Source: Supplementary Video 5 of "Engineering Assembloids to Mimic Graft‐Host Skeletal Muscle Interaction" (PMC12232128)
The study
The authors place human iPSC-derived neuromuscular organoids on decellularized mouse diaphragm pre-seeded with human muscle progenitor cells, and culture them together as "assembloids" (NMO-rSkM) to model a muscle graft meeting innervated host tissue.

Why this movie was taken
35-day assembloids were left untreated (NO CTX) or exposed for 6 h to cardiotoxin (CTX), which damages muscle fibres, and filmed 1, 5 or 20 days later (1D, 5D, 20D). Glutamate (10 µM), which acts on motor neurons, is added during recording. Green is the calcium dye Fluo-4 (brighter when calcium rises); tissue movement reports contraction. Whole-mount stereomicroscope view. The first frame is NO CTX; the last shows a different-looking view with no label, so conditions probably follow one another. Acquired at 5 fps, shown at 80 fps; no clock. Scale bar 1 mm.

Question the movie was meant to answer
Do calcium signal and tissue movement change when glutamate is added, and does this differ between untreated and cardiotoxin-treated assembloids?

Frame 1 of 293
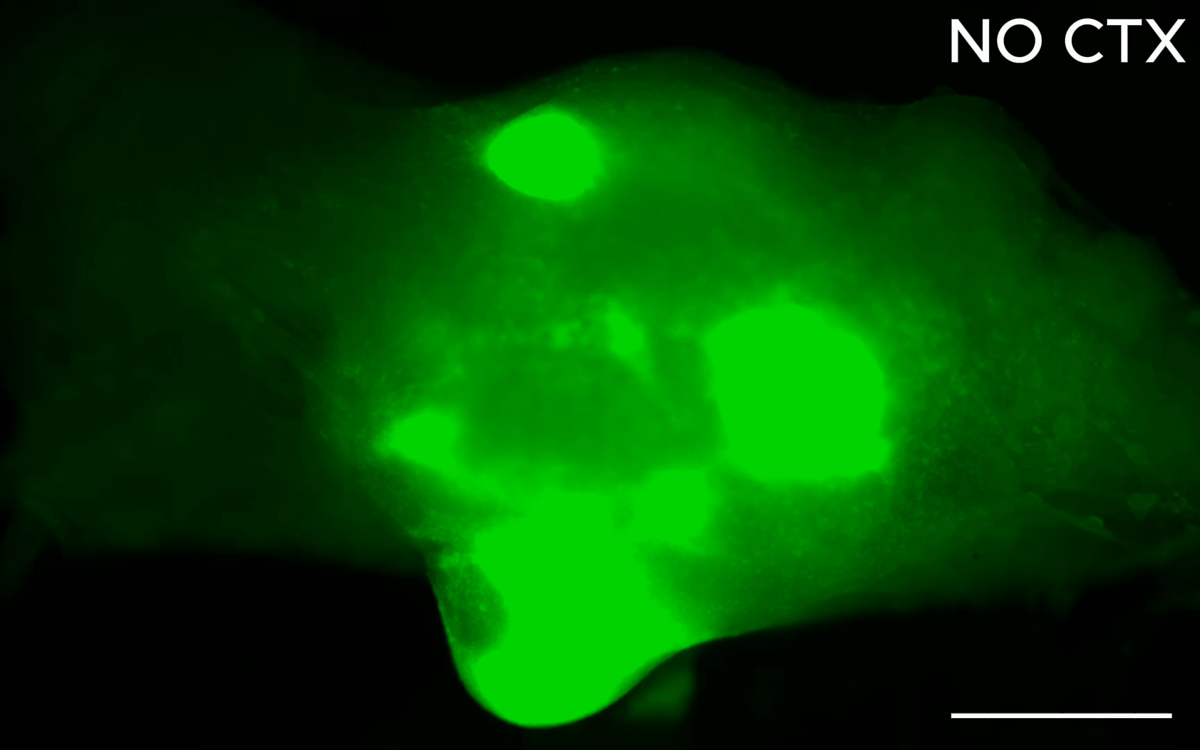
The assembloid joins two human tissues: neuromuscular organoids, in which iPSC-derived spinal-type neurons and skeletal muscle develop together, and a decellularized mouse diaphragm repopulated with muscle progenitors. The dense, intensely Fluo-4-bright masses are probably the organoids, thick and cell-rich, while the dimmer, speckled sheet spreading between and beyond them is probably the seeded muscle matrix, a thinner layer holding fewer cells.

In a working circuit, glutamate opens ionotropic receptors on motor neurons, which depolarize and fire. Their terminals release acetylcholine, muscle fibres depolarize, and the sarcoplasmic reticulum releases calcium that drives actin-myosin shortening. Glutamate therefore tests the whole chain from neuron to junction to fibre, because skeletal muscle has little direct contractile response to it. Cardiotoxin disrupts fibre membranes, so it should break the last link first, and later time points ask whether that link returns.

This undamaged assembloid is intact and dye-loaded, with the organoid masses seated on the sheet and one bulging past its edge. Their high signal reflects thickness and dye uptake as well as calcium, and they are saturated, so further calcium rises there could be hidden; the dimmer sheet and any tissue displacement will be more informative. A single frame cannot yet show whether it is resting or already twitching spontaneously.

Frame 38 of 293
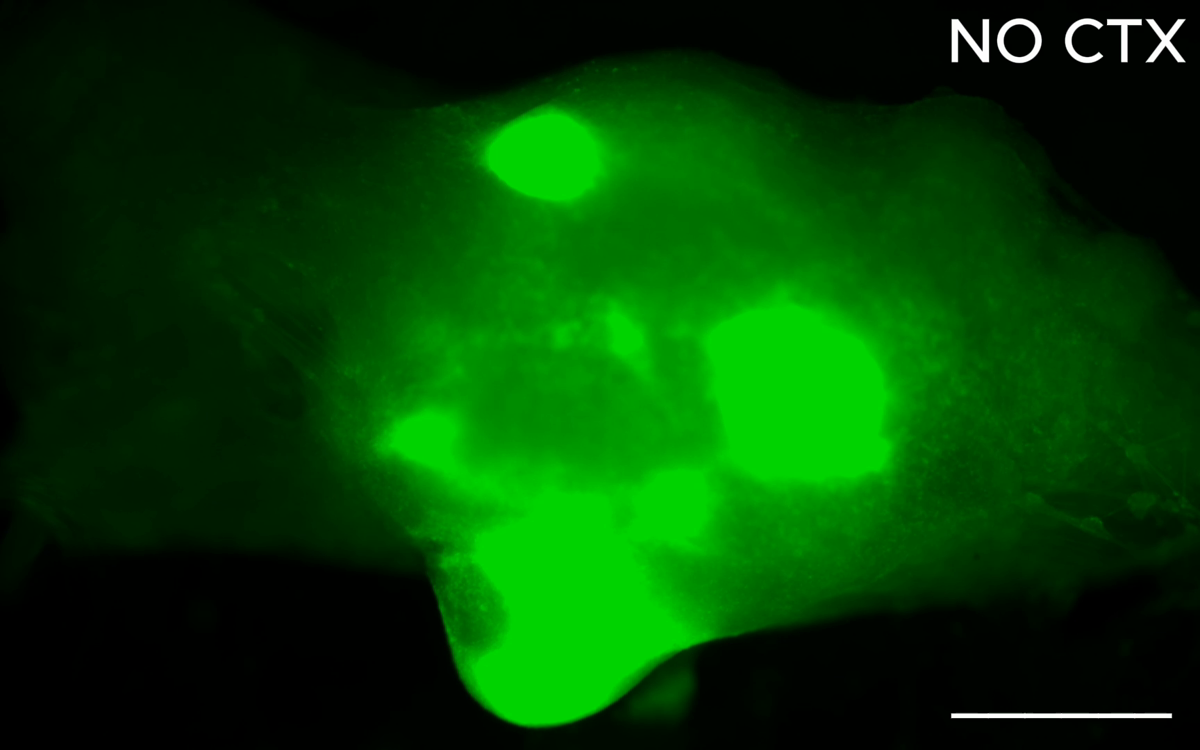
Glutamate reaches the undamaged assembloid, and calcium probably rises in one part of its seeded sheet. About nine frames after the "Glu 10 uM" label appears (at least 1.8 s), Fluo-4 jumps within a single frame, by about 8% among the fine strands and scattered cells beyond the large rounded organoid and by 2-3% along the nearby free edge. It holds for some 15 frames and has fallen to about 5% at the end, while the opposite half of the sheet never brightens.

In other human nerve-muscle co-cultures, glutamate excites motor neurons but not muscle alone, and fibres near the neurons then fire (PMC6516829), which would suit a local rise. The strands also sharpen and shift by up to about 9 µm, so contraction or refocusing by added fluid contributes there. The smoother sheet beside the organoid brightens with almost no sharpening, which favours calcium. Acetylcholine does not brighten the strand region in the paper's companion movie of this tissue, so the responding cells could be neurons or glia rather than muscle.

The organoids keep their outlines, with no strong shortening, and saturation hides calcium rises inside them.

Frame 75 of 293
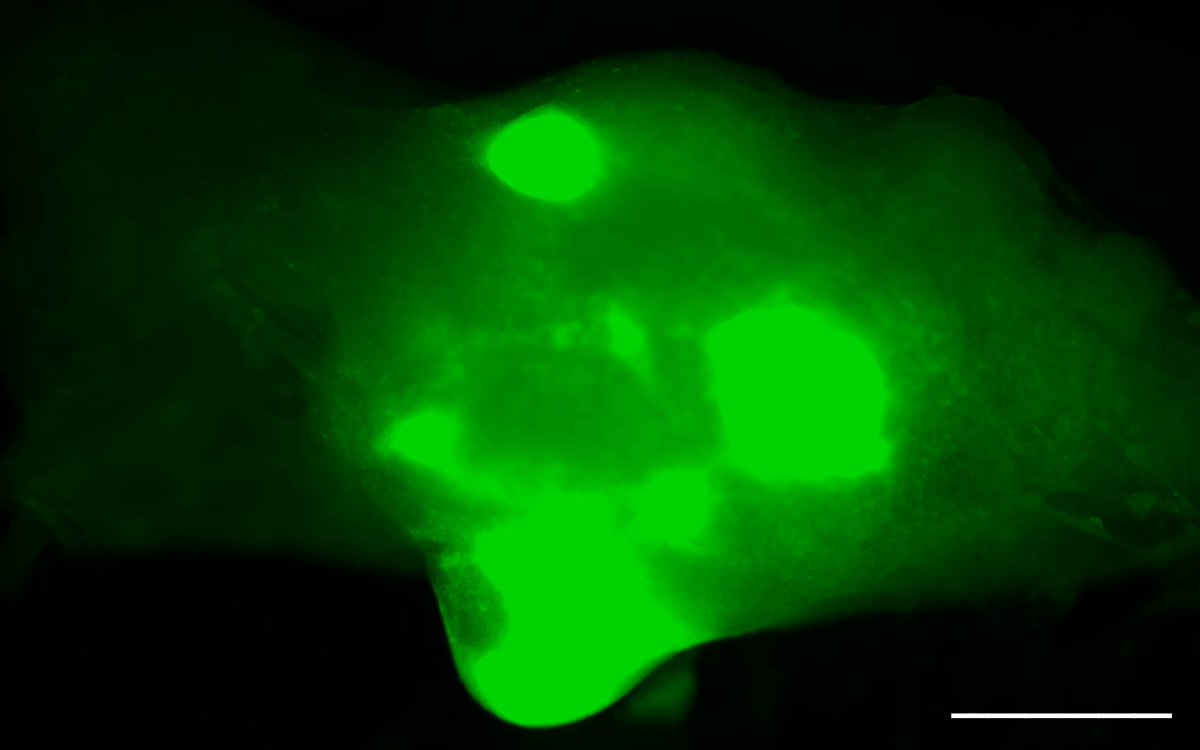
The undamaged assembloid's Fluo-4 signal now returns toward rest. Among the strands it falls steadily from about 5% above baseline to under 1%, passing half of its peak roughly 30 frames (at least 6 s) after onset, and the sheet's free edge settles back as well. It is still the same tissue, although the NO CTX label disappears partway through.

A single twitch would be over far sooner, because muscle pumps calcium back into the sarcoplasmic reticulum within a fraction of a second. So slow a decline suggests prolonged motor neuron firing, slow calcium release in progenitors or glia, or refocusing that gradually reversed. The small displacement of a few micrometres does not reverse as the calcium signal falls, so much of it may be a passive shift after fluid was added rather than contraction followed by relaxation.

In the paper's companion glutamate movie, another untreated assembloid brightens and moves in a similar way, whereas after BTX treatment it does not brighten. That makes a purely mechanical effect less likely and favours transmission from nerve to muscle, although here the link is inferred.

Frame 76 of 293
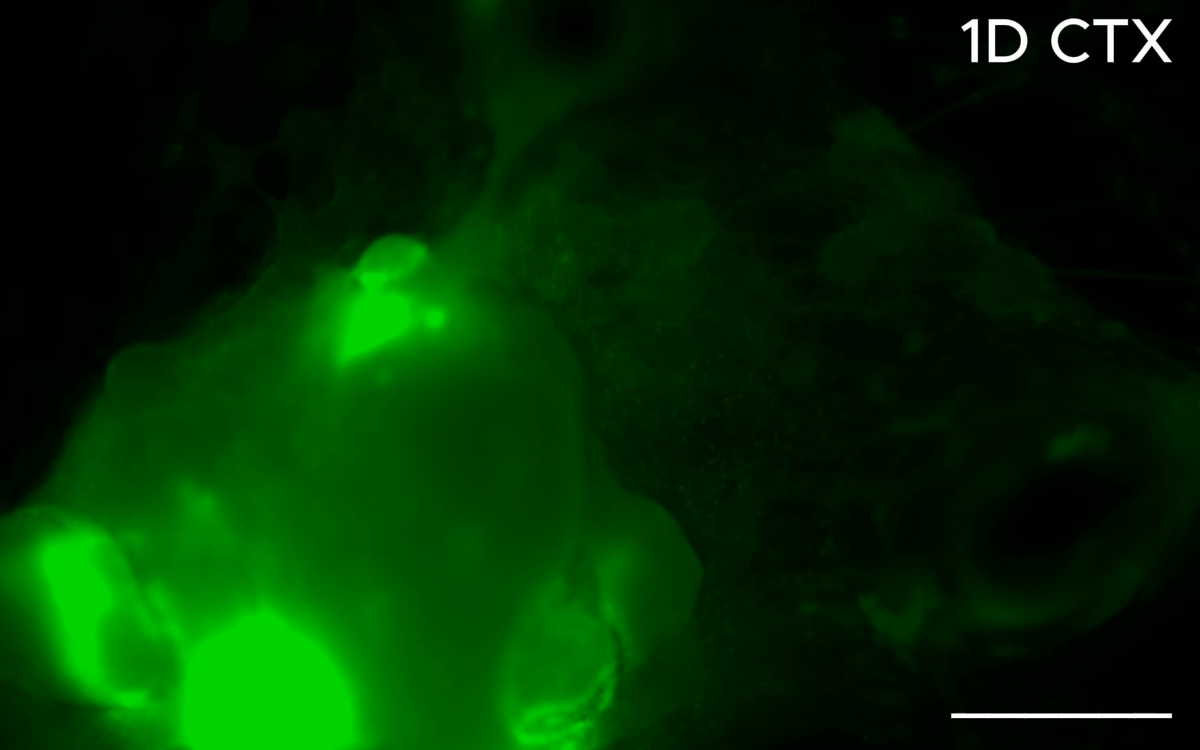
The movie now moves to a different assembloid, one day after its 6 h cardiotoxin exposure and with no glutamate label yet, so nothing here is a response of the earlier tissue. Cardiotoxin permeabilizes muscle membranes. In animal muscle, calcium then floods in, the fibres over-contract and die within hours, while nerve, basal lamina and many satellite cells largely survive. Day 1 should therefore catch the muscle link at or near its weakest, before new fibres could form.

The seeded sheet is dim and patchy, and a broad domed mass, probably organoid tissue, is only moderately Fluo-4-bright, with saturated lobes around its margin. Dead or leaky cells cannot hold the dye, so the dimness fits injury, but thinner seeding, poorer dye loading or different exposure would look the same. The bright lobes could be dense living tissue or calcium-overloaded cells. Only movement or a signal change after glutamate can test what still functions.

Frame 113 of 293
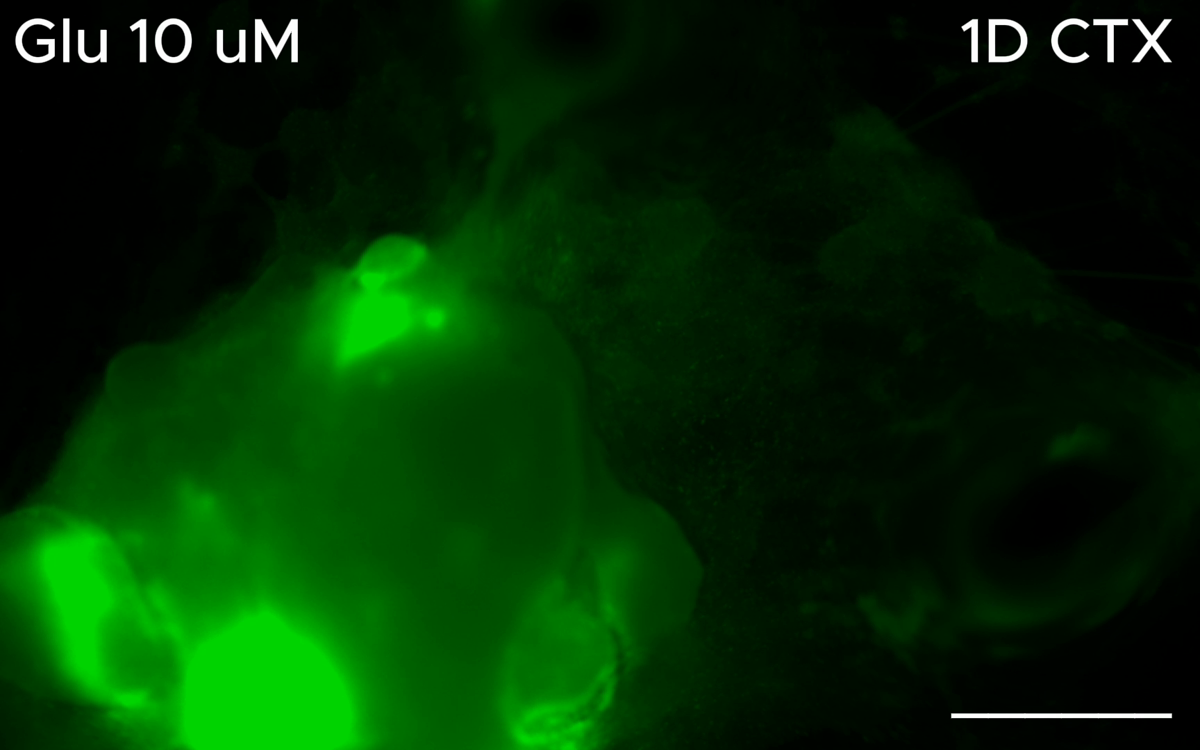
One day after cardiotoxin, glutamate produces no detectable response in this assembloid. The organoid mass keeps its outline, the sheet's edges stay put, and no part of the unsaturated tissue brightens by more than about 1% after the label; the dome only dims slowly, as bleaching would cause. The undamaged sheet's abrupt Fluo-4 rise after glutamate has no counterpart here.

That fits a broken last link: motor neurons may still fire, but fibres with ruptured membranes cannot hold the potential or calcium gradients needed to contract. The paper's companion movie of this same assembloid supports weakened muscle, because acetylcholine, which bypasses the neurons, moves it only about 5 µm and brightens just a small part of the sheet by about 6%. Some excitable muscle therefore seems to survive, so neurons or junctions could be impaired as well, and the saturated lobes could hide calcium rises.

Delivery may matter too. If every acquired frame is in the file, the label has been up for only about 6 s, whereas diffusion across half a millimetre of tissue takes minutes, so deep neurons may not yet have met glutamate. Without this assembloid's pre-injury response, the loss cannot be firmly blamed on cardiotoxin.

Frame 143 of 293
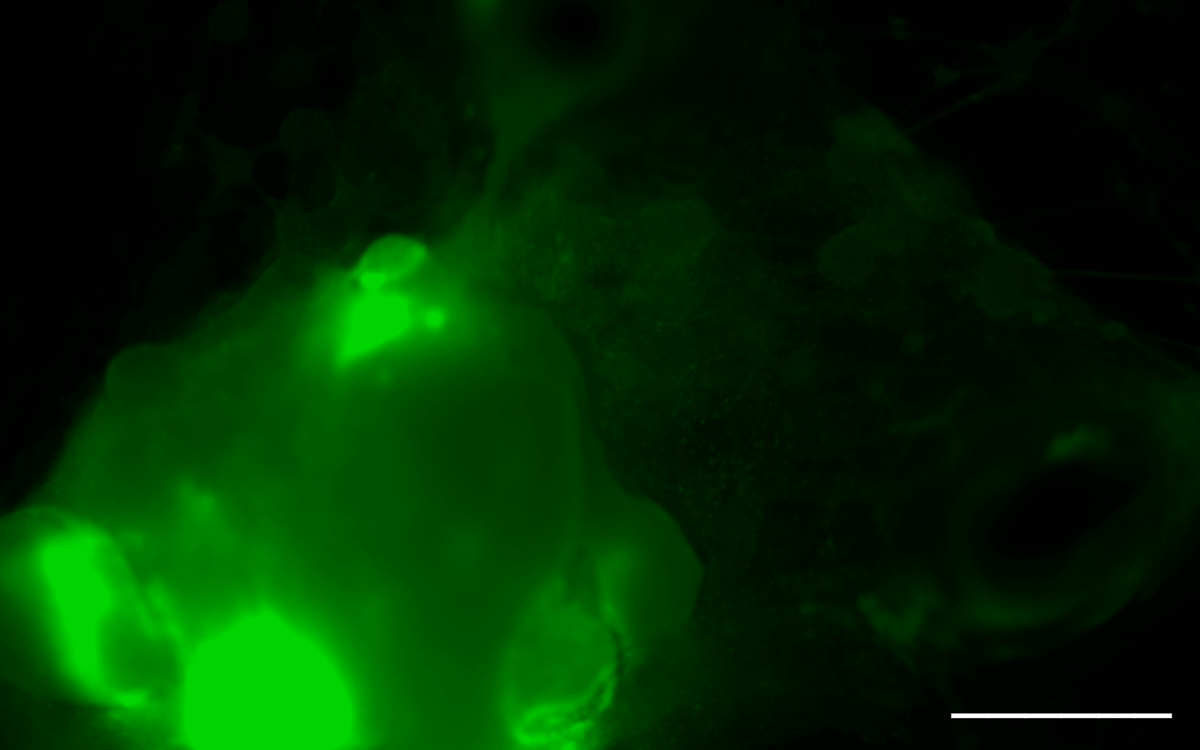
The injured assembloid stays quiet for at least 6 s more. The organoid dome and its marginal lobes keep their outlines, the thin strands at the sheet's edge are not pulled, and Fluo-4 shows only the continuing slow fade, with no rise in the sheet. The tissue is the same, although its labels disappear.

This makes a slightly delayed response from superficial neurons less likely, but deep neurons could still be waiting for glutamate to diffuse in. The steady signal also suggests no rapid calcium flooding or dye loss now. That would fit membrane rupture that ended many hours earlier, leaving dead fibres and stable survivors, though the sheet's dimness alone cannot prove fibre death.

At this stage the undamaged tissue was still coming down from its Fluo-4 rise. Here there is no rise to decay, so the two tissues differ in calcium signal as well as in movement, with the reservation that each is a single sample.

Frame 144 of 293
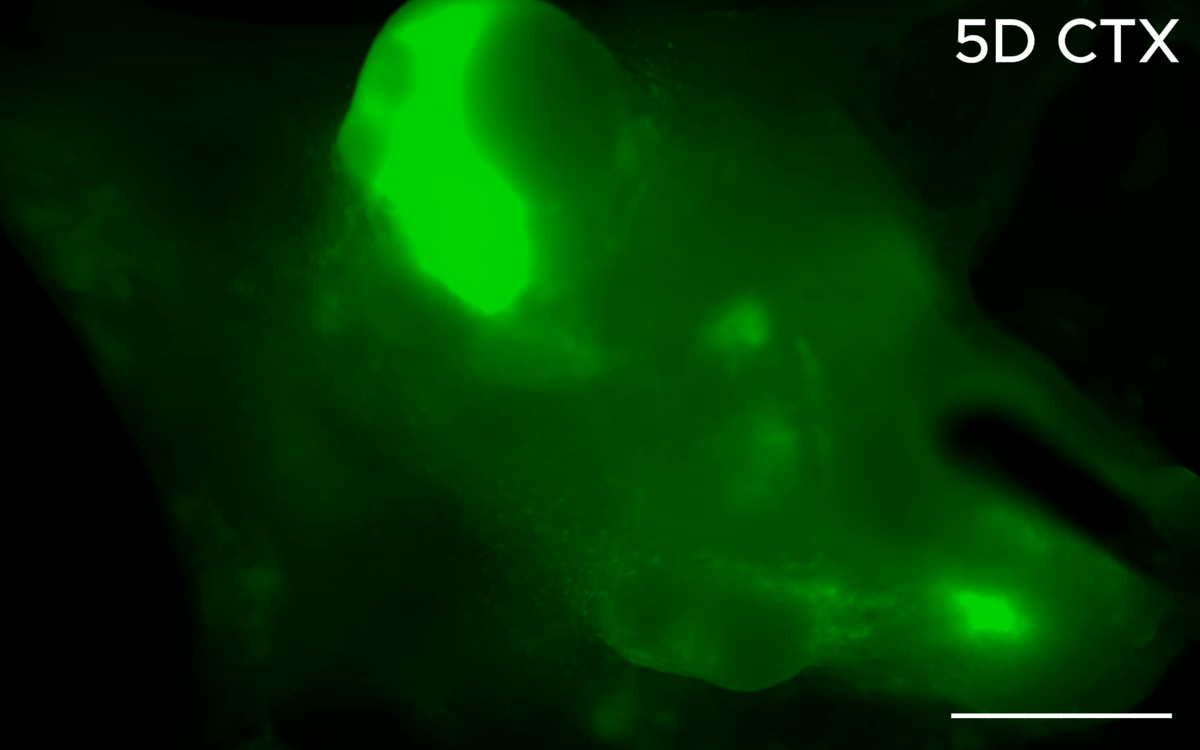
The system is now another assembloid, five days after cardiotoxin and with no glutamate label yet, so its differences from the day-1 tissue are not recovery we have watched. In mouse muscle, day 5 is typically when activated satellite cells have multiplied and are fusing into thin new myotubes. Here the survivors would be human progenitors, probably without the macrophages that clear debris and time this repair in an animal. New myotubes can handle calcium before they have mature sarcomeres or junctions, so signal might return before movement.

The seeded sheet holds a low, fairly continuous Fluo-4 signal, with bright speckles clustered by the lower rounded mass. These are probably dye-retaining, living cells, but survivors and newly formed muscle would look alike. The large organoid is saturated over much of its extent, so its dimmer part and the speckled sheet are where a glutamate response could be read.

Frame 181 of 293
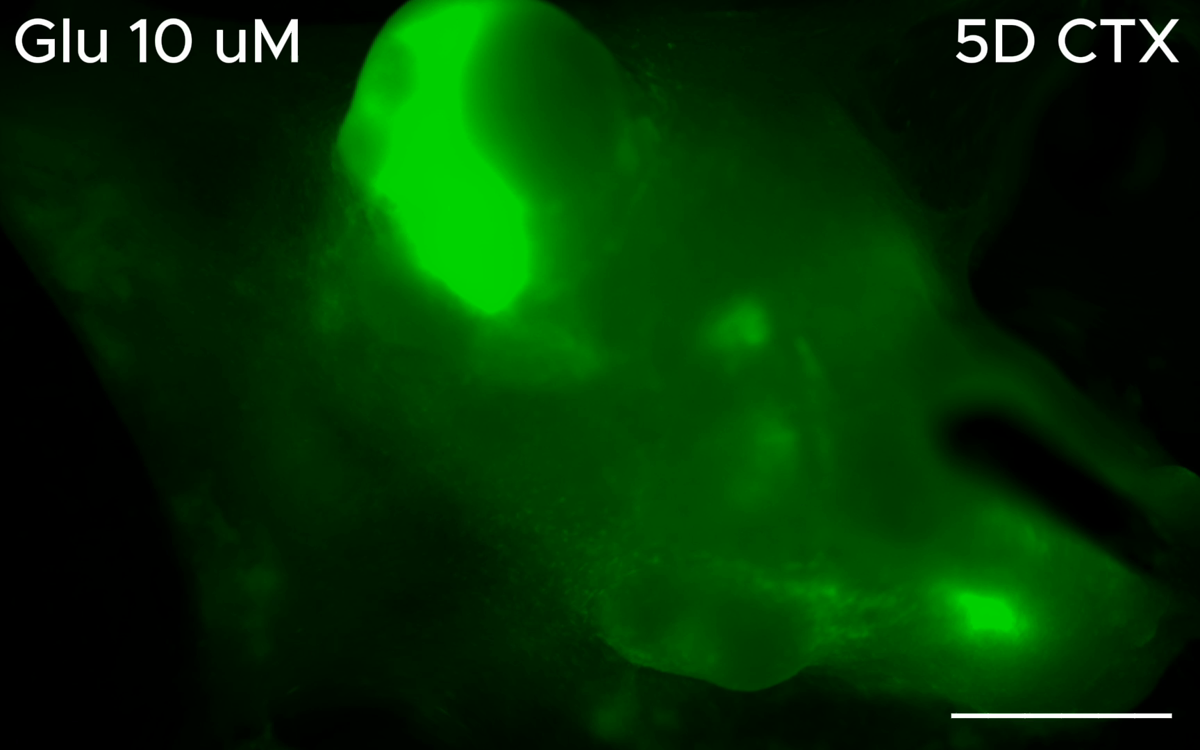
Five days after cardiotoxin, the assembloid shows no calcium rise after glutamate. About five frames after the label appears (at least 1 s), the whole tissue instead dims in one step, by roughly 1% in the speckles near the lower mass and in the dimmer part of the large organoid and by 2-3% in the sheet beyond that organoid. The tissue also shifts by only about 1 µm. A fall this widespread and sudden is probably optical, from fluid being added or a gap in recording, rather than calcium leaving every cell at once. It also suggests that adding fluid does not by itself brighten a sheet.

I suggested that calcium signalling might return before movement, but glutamate reveals neither. The speckled cells are unsaturated and fairly well in focus, so a strong, shared calcium rise there should have been visible. They may be unfused progenitors or young myotubes that motor axons have not reached; without a working junction, motor neuron firing would not excite them. They could equally be non-muscle cells.

Glutamate may not yet have reached deep neurons, so the quiet shows no detected recovery of nerve-to-muscle control rather than proving the circuit is disconnected.

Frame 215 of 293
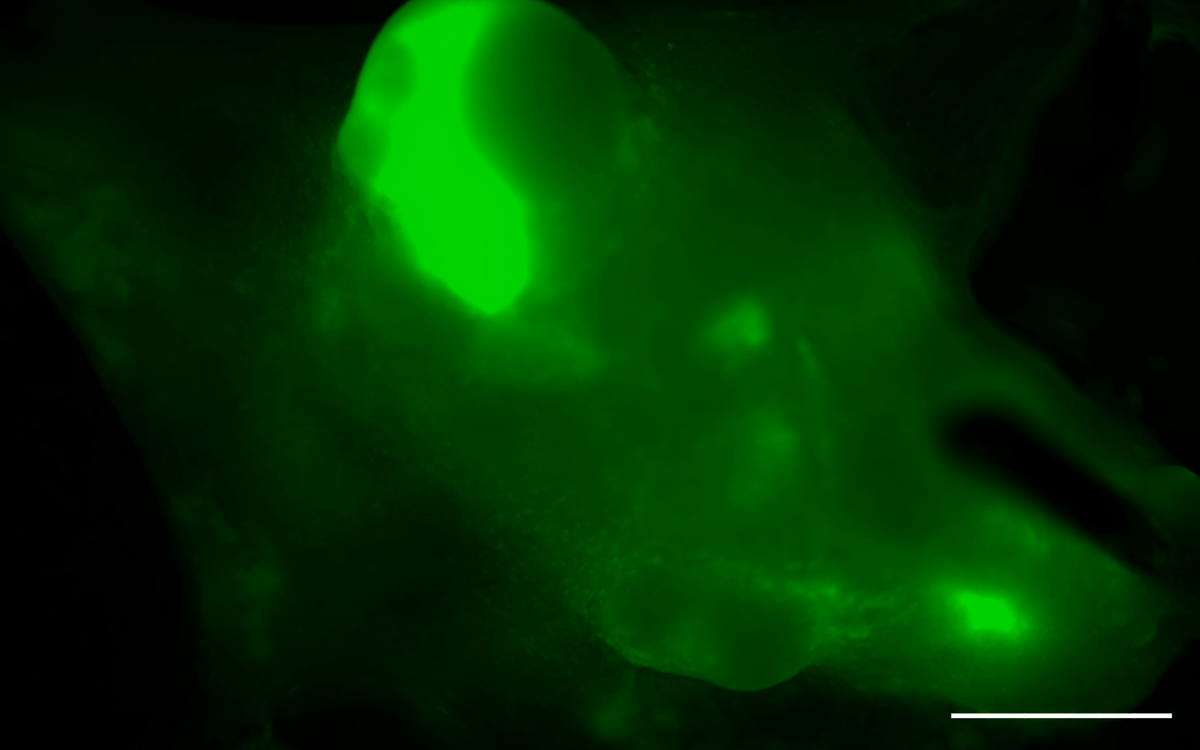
The day-5 assembloid stays quiet for about 7 s more, assuming every acquired frame is in the file, so no delayed glutamate response appears. Fluo-4 only fades slowly in the speckled cells and sheet, and the sheet's free edge and the narrow tissue bridge beside the dark gap are not pulled. Such a thin bridge should deform readily if muscle nearby shortened, unless the matrix is anchored there and any force is isometric.

Slow calcium signals are also absent: in other progenitors and glia, release from internal stores often lasts many seconds, yet none is evident in the unsaturated cells. The quiet therefore probably extends beyond fast muscle activation, at least near the surface.

To glutamate, day 5 looks no more responsive than day 1. In the paper's companion movie, however, acetylcholine raises Fluo-4 by about 9% across the sheet beyond this same organoid, with only weak movement. Cells there can evidently respond to the transmitter. The missing step under glutamate is therefore probably motor neuron drive or the junction, as expected if new myotubes carry acetylcholine receptors before axons reach them. Their weak movement would fit immature contractile machinery.

